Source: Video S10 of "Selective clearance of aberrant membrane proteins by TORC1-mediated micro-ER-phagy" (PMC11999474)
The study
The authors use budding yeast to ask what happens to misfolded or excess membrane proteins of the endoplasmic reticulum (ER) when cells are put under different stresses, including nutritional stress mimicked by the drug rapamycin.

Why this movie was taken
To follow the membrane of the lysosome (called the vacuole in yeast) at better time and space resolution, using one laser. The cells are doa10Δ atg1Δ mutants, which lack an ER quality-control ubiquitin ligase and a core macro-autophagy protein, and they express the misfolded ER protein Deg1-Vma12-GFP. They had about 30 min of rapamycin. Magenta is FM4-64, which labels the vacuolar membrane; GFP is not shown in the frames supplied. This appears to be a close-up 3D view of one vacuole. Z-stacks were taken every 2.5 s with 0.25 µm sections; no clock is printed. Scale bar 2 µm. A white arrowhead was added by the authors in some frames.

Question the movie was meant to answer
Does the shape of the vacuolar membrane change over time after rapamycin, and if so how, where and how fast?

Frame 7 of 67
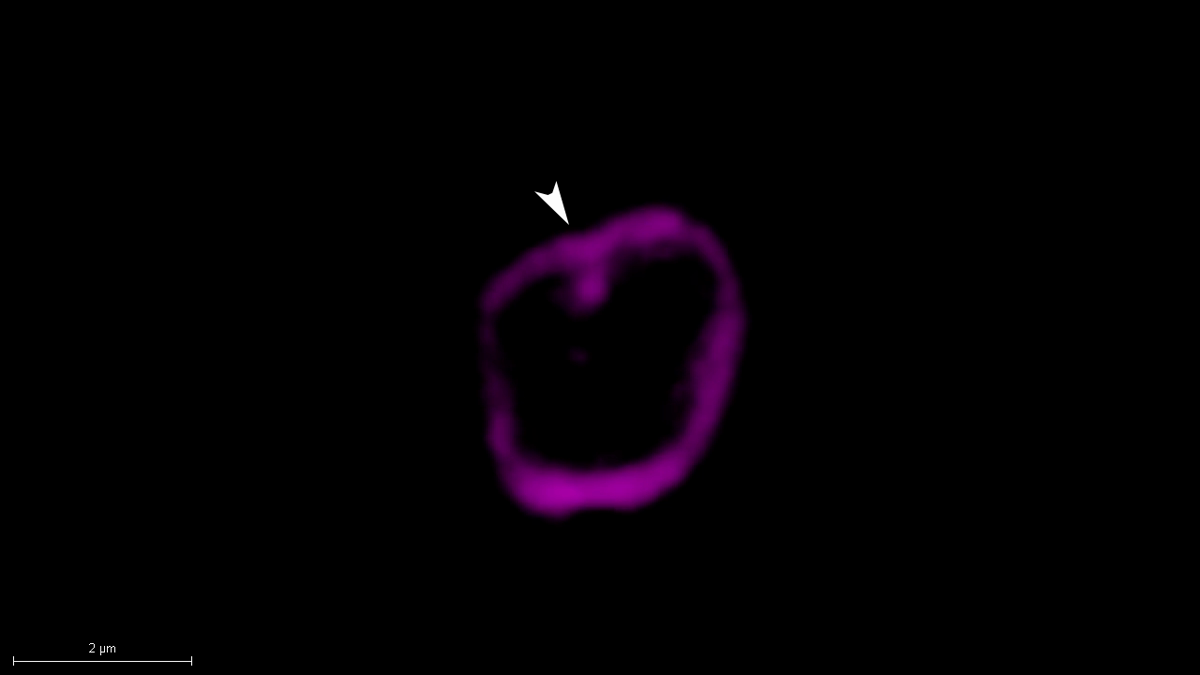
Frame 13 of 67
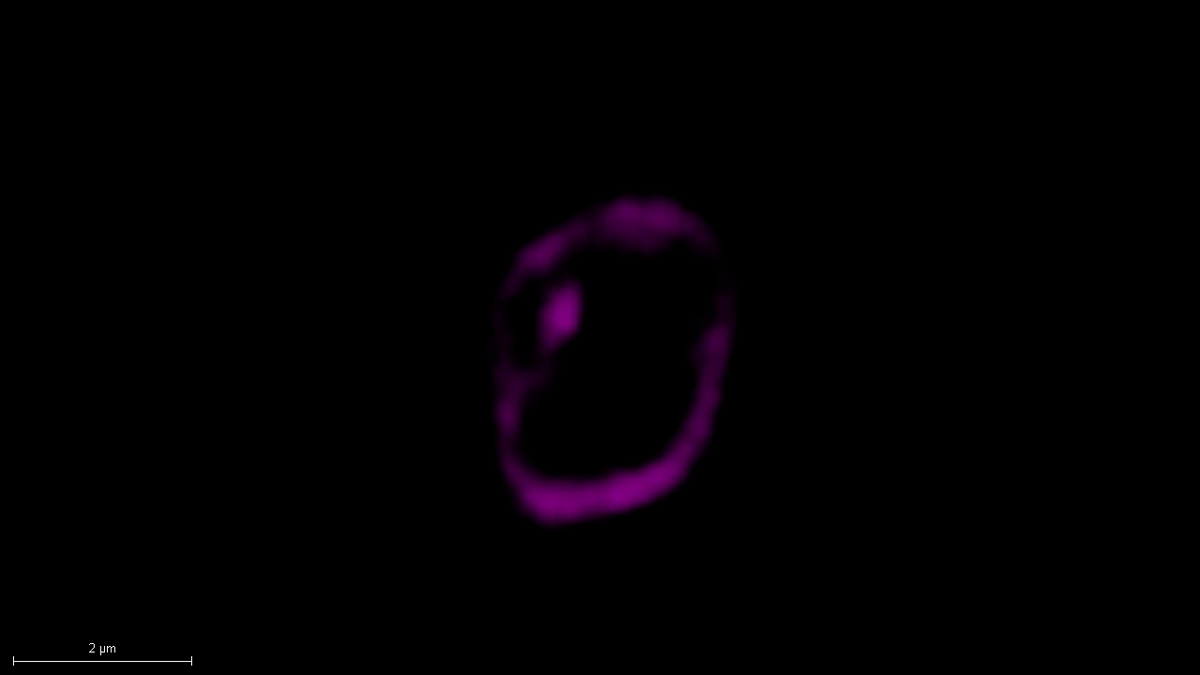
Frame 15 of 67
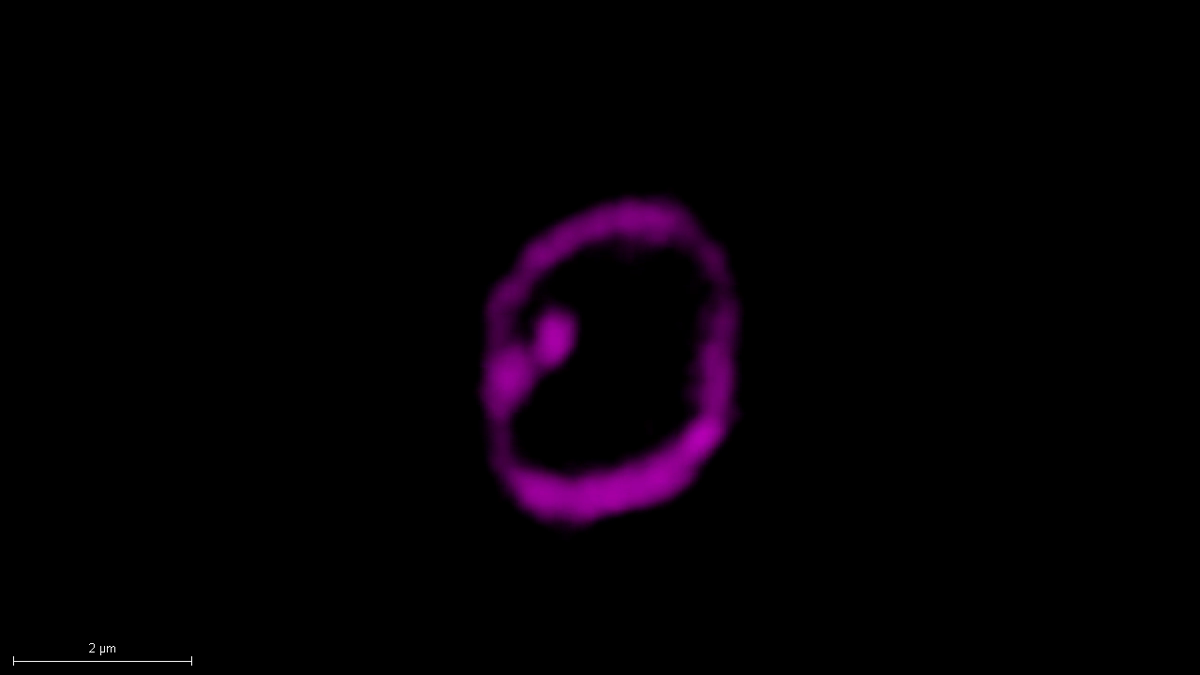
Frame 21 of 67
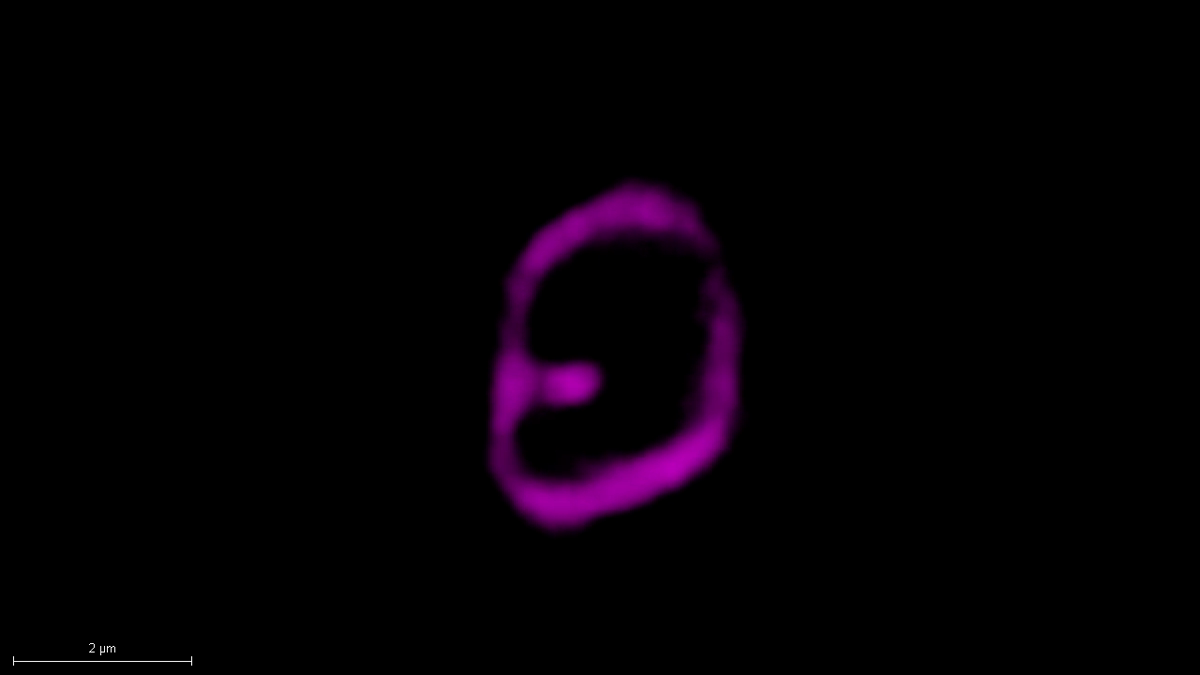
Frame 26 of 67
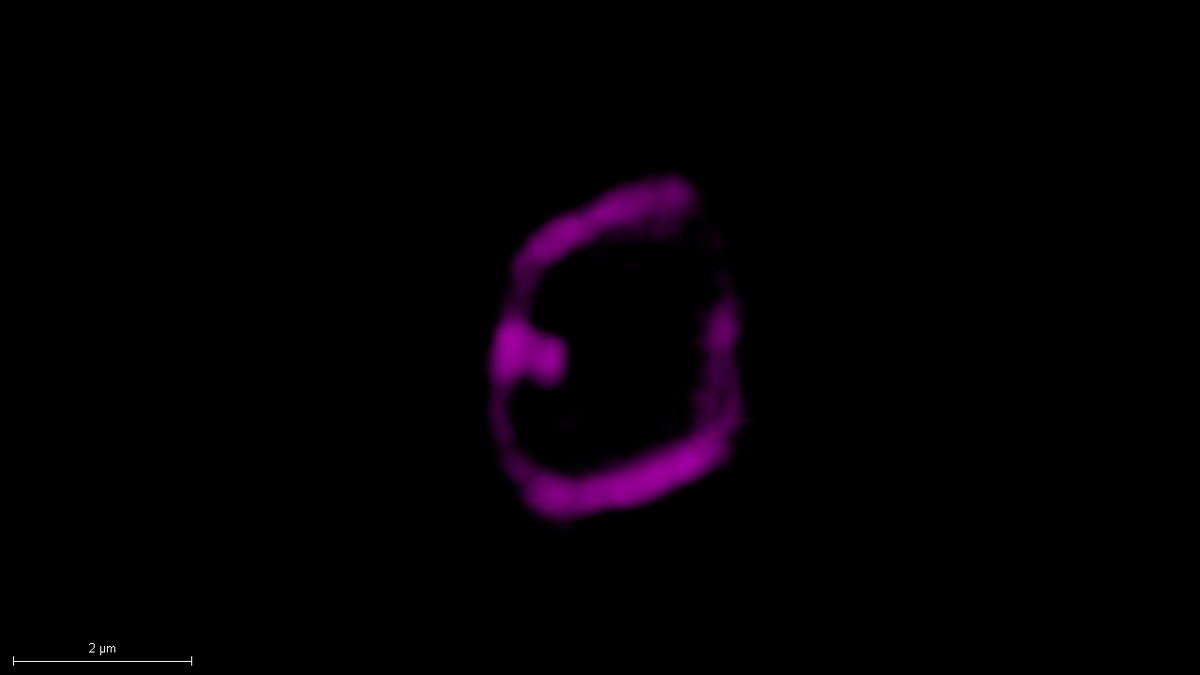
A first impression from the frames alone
The side-wall site exists before the body reaches it, so the body may switch attachment from roof to side wall. Seen: at frame 10 the body has no visible roof link, while a separate inward thickening already stands on the side wall about 1 µm away. By eye, that wall site stays at about the same level through frames 13, 15, 19 and 21. The body moves steadily down the lumen to that level and ends almost perpendicular to the site. Its path is continuous from the original roof knob. The notes treat this mainly as one pivoting fold. Inference: there are two other readings. A released or nearly released lumenal vesicle could dock on a prepared lumenal wall site, or one arched tube rooted at both roof and side wall could lose its roof root. Docking and re-merging would be a retrieval or back-fusion event, not the expected one-way microautophagy. Blur and depth could hide a continuous tube.

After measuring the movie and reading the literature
Inward membrane body: roof link fades, wall link forms
In one event in one rapamycin-treated yeast cell, a piece of vacuole membrane that bulged in from the top lost most of its visible link there, moved about 1 µm and became joined to a thickening on the side wall, but the images cannot tell whether it was ever cut free.

What cannot be tested comes first. There is one event in one cell, no raw z-slices, no cargo channel during the event, no dye-exchange test, and my blur control failed. Release, docking and back-fusion are therefore untested.

After rapamycin, yeast vacuoles fold membrane inward to take up pieces of ER. The paper counts such an event as done within about 8 s. The question is whether one inward body, having left the roof of the vacuole, joins the side wall.

The file holds 24 distinct images, each shown two or three times, so the finding rests on five time points over 10 s. Figure S3A prints the same sequence. Supplement 3 tilts three of these time points in 3D.

The observation holds. The body moves without a jump from (591,283) at frame 7 to (572,383) at frame 21, about 0.1 µm/s. The weakest point between body and roof, relative to the body, falls 0.81, 0.20, 0.06, 0.04, 0 over frames 7, 10, 13, 15 and 18. Between body and side wall it goes 0, 0, 0.12, 0.61, 0.52. The wall shelf is present at frame 10, when its link to the body is zero, about 5 s before clear contact. It is thin at frame 7, so it is not old.

Several measurements speak against a clean cut. The roof link at frame 10 is weak rather than absent, and the body fades more slowly toward the roof than on its free side. Frame 13 is dim and has weak links to both sides. A faint strand already runs from the side wall to a speck at 2.5 s. At 5 s one tilt shows a dark gap between body and wall site, but the opposite tilt lays the body's end over the left wall.

I infer that the likeliest reading is a still-tethered fold whose root changes place (about 40%), although no moving root is seen. A thin strand or arched tube (20%), two invaginations (15%), a docking vesicle (15%) and a display effect (10%) remain.

The passages read in the source do not mention the later join. None of 3 independent membrane-dye movies shows it. Return of internal vesicles is reported for multivesicular bodies (opening only); a microautophagy review, opened by keyword, describes scission.

The value is a narrow caution: in the paper's own example, the body at the 'after' time point is later joined to the wall. Raw slices of frames 7-15 would decide.

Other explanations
Probabilities sum to 100%.
1. Tethered fold with a moving root: about 40% (above).
2. Released vesicle that docks or fuses back: about 15%. For: body-wall 0.00 and roof 0.10-0.20 at f10, wall fold present beforehand. Against: roof residual at f10-f15, slower fade toward the roof, f13 links to both sides; release and fusion untested.
3. Arched tube or thin strand rooted in roof and wall: about 20%. For: at 2.5 s a faint strand runs from the left wall to a speck (main f7, about (577,356)); f13 has both links (0.06, 0.12); in the opposite tilt at 5 s the body reaches the left wall. Against: body-wall 0.00 at 5 s in front view and a clear gap in the other tilt. A tube below the display floor is not excluded.
4. Two invaginations that meet or overlap, the 2.5 s speck being the tip of the second: about 15%. For: speck near the later wall level. Against: continuous body track.
5. Display or blur effect only: about 10%. For: brightness and clipping vary strongly and the blur control failed. Against: the two link measures change in opposite directions; supplement 3 shows the same shapes at 5 s.

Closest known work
PMC11999474 (opened, source, nearest): same cell and frames are printed; it reads them as an invagination and does not, in the passages read, discuss the later join. What is left as new is only that description, for one event.
PMC12934144 (opened by keyword, 2026 microautophagy review): invagination then scission into the lumen; passages returned for 'retract', 'back-fus', 'retrofus', 'reversib' did not describe return. Not read in full.
PMC8445322 (opening only): retrofusion of internal vesicles with the limiting membrane of multivesicular bodies. Same kind of idea; different organelle. So return of lumenal membrane is not a new idea in general.
PMC4163648 (opening only): yeast ER whorls enter the vacuole by invagination.
PMC7542719 (opening only): ESCRT in yeast microautophagy.

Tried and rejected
First view crop cut off the left half of the vacuole and was not used. Roof-edge fall-off controls were unusable (at f10 they started on the white arrowhead; others included thick wall), so no blur test passed. The idea of a long-standing wall site was rejected: it is thin at f7. The supplied S10 label was rejected in favour of S9. A thick tube crossing from body to wall at 5 s was not seen in the front view or one tilt, but the other tilt is ambiguous. Searches 24, 25, 26, 37 and 38 returned no report of re-attachment in the yeast vacuole; they cover only openly licensed titles and abstracts.

